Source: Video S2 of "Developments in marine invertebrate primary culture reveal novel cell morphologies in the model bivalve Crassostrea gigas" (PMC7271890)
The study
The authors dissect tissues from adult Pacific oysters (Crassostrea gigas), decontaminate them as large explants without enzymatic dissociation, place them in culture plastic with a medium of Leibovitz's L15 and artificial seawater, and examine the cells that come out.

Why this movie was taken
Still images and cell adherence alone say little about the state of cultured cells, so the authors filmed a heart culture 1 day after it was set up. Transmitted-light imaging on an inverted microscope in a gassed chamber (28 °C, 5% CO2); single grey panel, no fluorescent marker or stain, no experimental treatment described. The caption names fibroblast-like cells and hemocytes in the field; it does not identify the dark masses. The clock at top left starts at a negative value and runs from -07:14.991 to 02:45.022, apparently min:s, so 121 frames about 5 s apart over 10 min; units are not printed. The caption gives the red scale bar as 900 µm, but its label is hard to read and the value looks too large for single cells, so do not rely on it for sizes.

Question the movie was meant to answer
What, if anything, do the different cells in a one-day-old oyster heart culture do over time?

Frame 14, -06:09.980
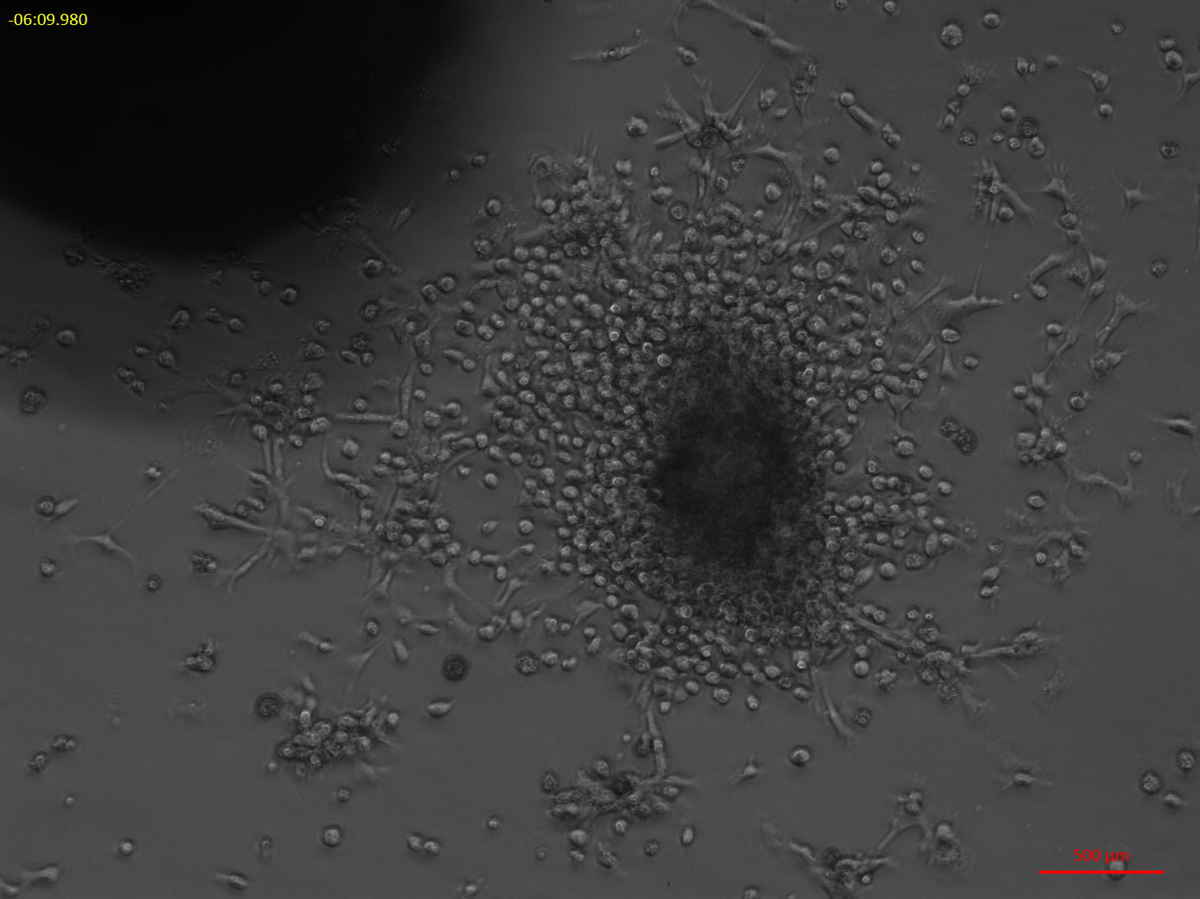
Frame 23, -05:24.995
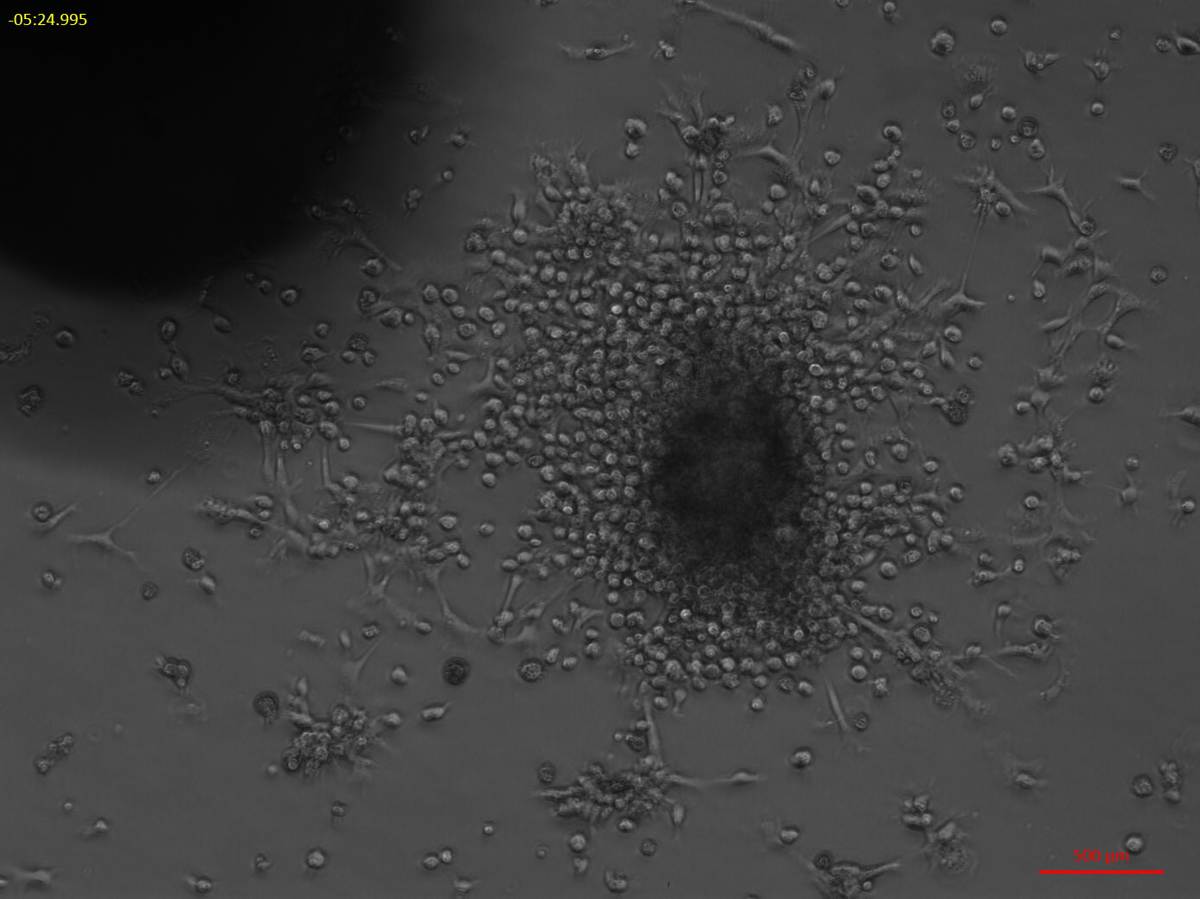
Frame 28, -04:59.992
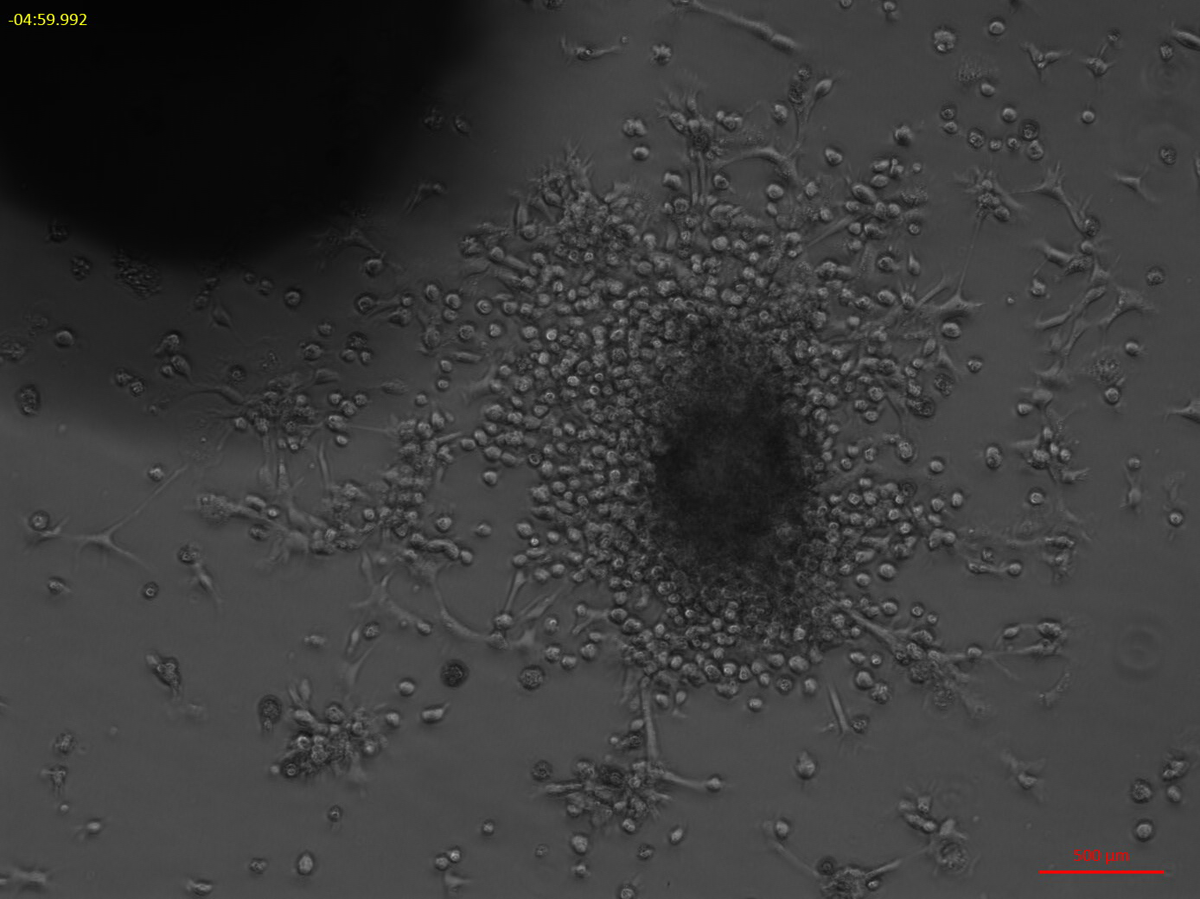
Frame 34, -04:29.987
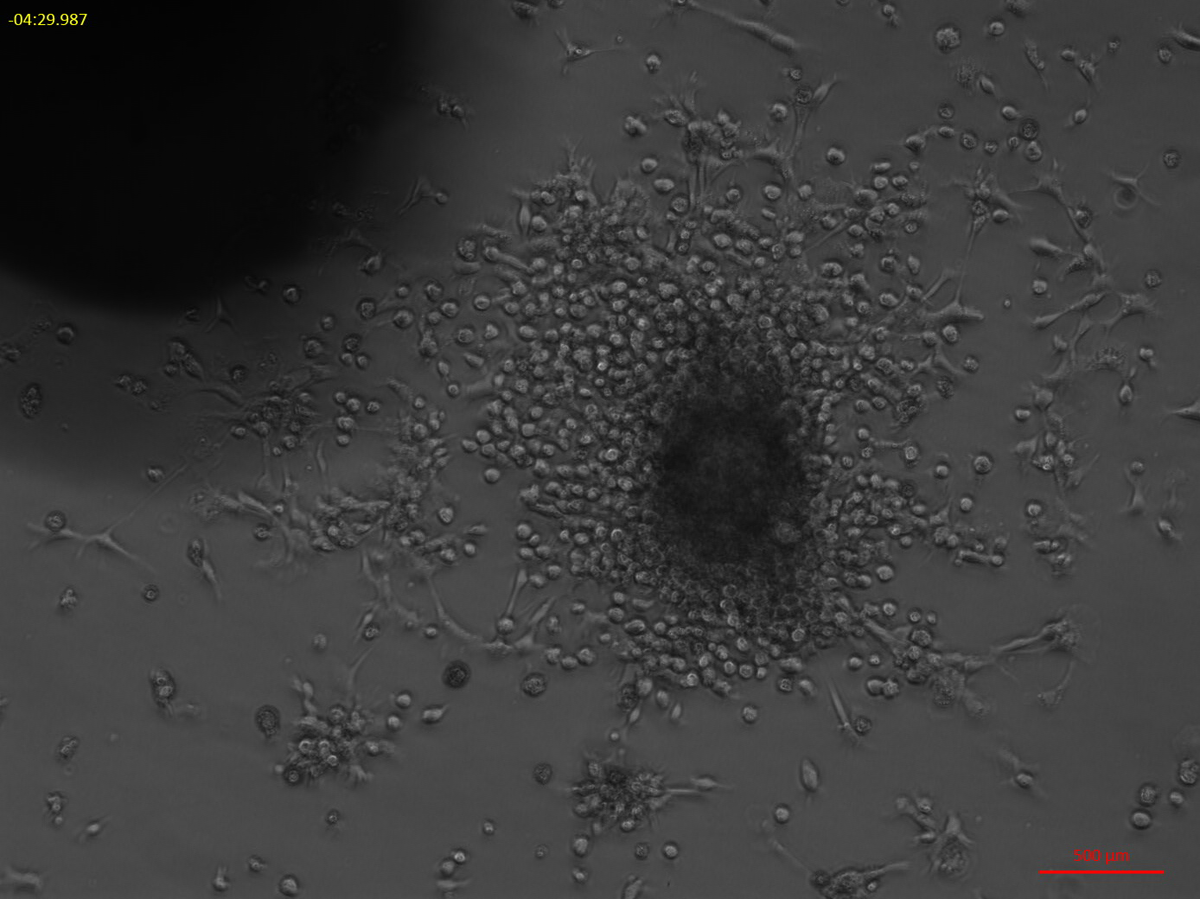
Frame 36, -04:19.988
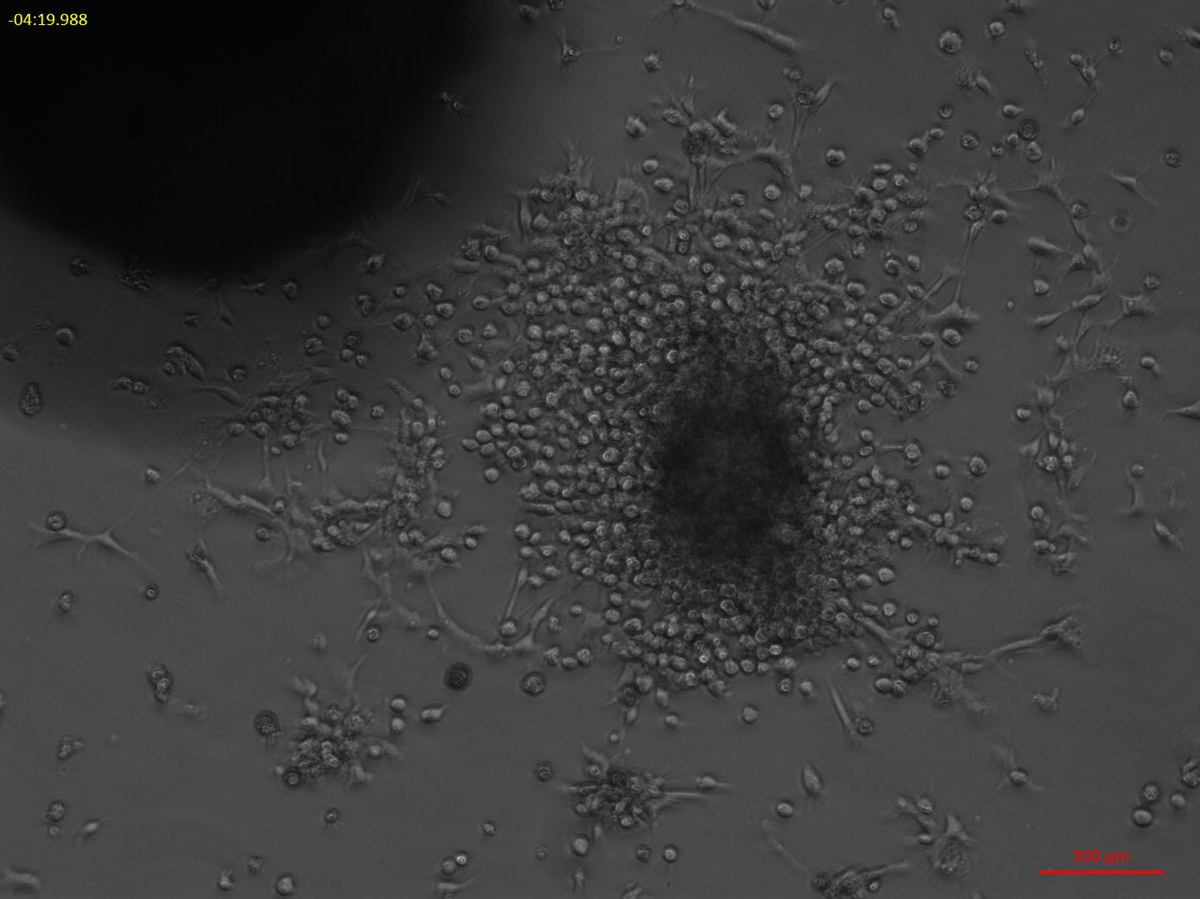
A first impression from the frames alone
The explant makes repeated, stereotyped out-and-back swings roughly every eleven frames. Seven large excursions begin about 55 to 60 clock seconds apart and follow nearly the same path: the lower edge covers attached cells while the crowd-facing side withdraws, then both reverse. Attached cells stay put, so neither the stage nor the focus produces this. Bivalve heart muscle beats on its own pacemaker activity, so slow contraction of surviving muscle is possible. A faster beat sampled once per frame, or a periodic disturbance from gas or temperature control, could give the same record.

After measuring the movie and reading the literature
Oyster tissue mass jerks about once a minute
In one oyster heart culture filmed a day after set-up, a dark mass that is probably the tissue fragment shifts sideways about once a minute and snaps back, while the cells stuck to the dish stay put; whether heart muscle drives it was not tested.

The tests that would prove a heartbeat here - fast filming, a killed or blocked explant, chamber logs - do not exist for this movie. What follows is one mass in one culture.

An oyster heart is muscle that paces itself, so a piece in a dish may keep beating. Here a large, blurred dark mass lies above attached cells. It repeatedly shifts down and left by about 30-65 px, and comes back. The direction is the same in 9 of 9 fitted outward moves and reversed in 9 of 9 returns.

The shifts begin on time. Eight onsets between frames 12 and 90 are 11.1 +/- 0.38 frames apart, about 56 s; a ninth, near 99-103, is blurred. Returns are less regular: ten of them, spaced 7 to 14 frames, because the mass stays displaced for one to five frames. After frame 104 nothing more happens.

The camera is not responsible. At the jumps, attached cells move no more than at other times in any of four patches, and far-field brightness does not change.

What moves the mass is open. Its visible outline slides as a rigid body, without shrinking. Most of it is out of the picture, so a contraction there could drag this end, but a loose mass pushed from outside would look the same. The return is quicker than the outward move in 8 of 10 cycles; the beating heart of Video S1 also jumps fast and returns slowly, though only one cycle is recorded.

I favour slow muscle contraction, at a little under even odds. Cultured flat-oyster hearts average about 1.8 beats per minute before a medium change (PMC13578407), so this rate would be ordinary. Two rivals survive. A heart at 11 or 13 beats per minute, sampled every five seconds, gives the same spacing if its beat varies by about 1% or less. And onsets this even could come from a chamber timer nudging a loose mass. The variable hold and the final stop count against both, but do not exclude them.

The source paper reports that dissected hearts beat for weeks, without rates. None of its heart-culture stills shows this motion, and Video S2 is used only for cell activity. What is new is small: an interval for one mass a day after dissection, and a caution that five-second frames cannot tell a slow heart from a fast one.

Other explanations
1) Faster heartbeat aliased by 5-s sampling, 0.22. For: a period near 4.6 or 5.5 s (13 or 11 beats/min) gives this spacing and fits 13.9 +/- 5.1 beats/min in flat-oyster hearts after fresh medium. Simulated onset SD is 0.38 frame at 0.3% beat variation and 0.58 at 1%; an SD of 0.5 or less occurs in 42-47% of runs at 1%, 10-16% at 2%, 0% at 5%. So it needs a very steady beat. Against: dwell of 1-5 frames at constant onset spacing, and the late stop. If aliased, the fast-return shape means nothing. Not excluded.
2) Passive nudging of a loose mass by a chamber, gas, heater or stage cycle, 0.2. For: onsets nearly clockwork, rigid translation, creeping mass. Against: variable return times; no onset in the last 17 frames; attached cells and far-field brightness show no matching change. Flow on the loose mass alone is not excluded.
3) Pull by attached cells or cilia, with slip and snap, 0.08. For: slower out than back; mass drifts to the crowd. Against: cells beneath do not recoil; clockwork onsets are not expected.
4) Stage, focus, lamp or splice artefact, below 0.02: attached cells still, clock regular. Remaining about 0.03 is unassigned.

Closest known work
Nearest: PMC13578407 (opened, passages). Flat oyster Ostrea edulis whole hearts contract in culture for up to nine months; after day 14, 1.82 +/- 2.09 beats/min before and 13.90 +/- 5.10 after medium change; day 0 faster than days 14-35. Same: isolated oyster heart, slow rate. Differs: species, culture age, whole hearts, direct counts.
PMC7271890 (source, opened): same species and system, hearts beat; no rate.
PMC4916204 (opened, passages): beat intervals in intact juvenile oysters, slow sporadic beats before standstill in the cold.
PMC6746976 (opened, passages): heart rate v temperature in intact Pacific oysters; context only.
PMC5155536 (abstract only): mussel heart 5-35/min.
Left as new: an interval for one unidentified mass in one day-old Pacific oyster culture.

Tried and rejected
My first draft said the rhythm is irregular early; that holds only for returns. Onsets are even from frame 12, which also weakened an argument against a timer and against aliasing.
"Every return in one frame" was too strong: 8 of 10.
Stage drift, focus and brightness cycles: no match.
Scale fits in a check: optimiser stuck, replaced by a check.
A mid-cycle withdrawal of the right edge at 40, 51, 63, 74, 85 fades to 0-10 px and is not claimed.
Trace bL was spoiled by the clock text.
Folding gave 11.0 frames for the lower edge and one right-edge trace, but 17 for another: against a single clean period in every direction.
Onset lists depend on threshold after frame 88.
Sizes are not given because the 900 um bar is doubtful.
Searches 17-20, 24, 25, 33, 34 found no slow-beat record for Pacific oyster heart explants.

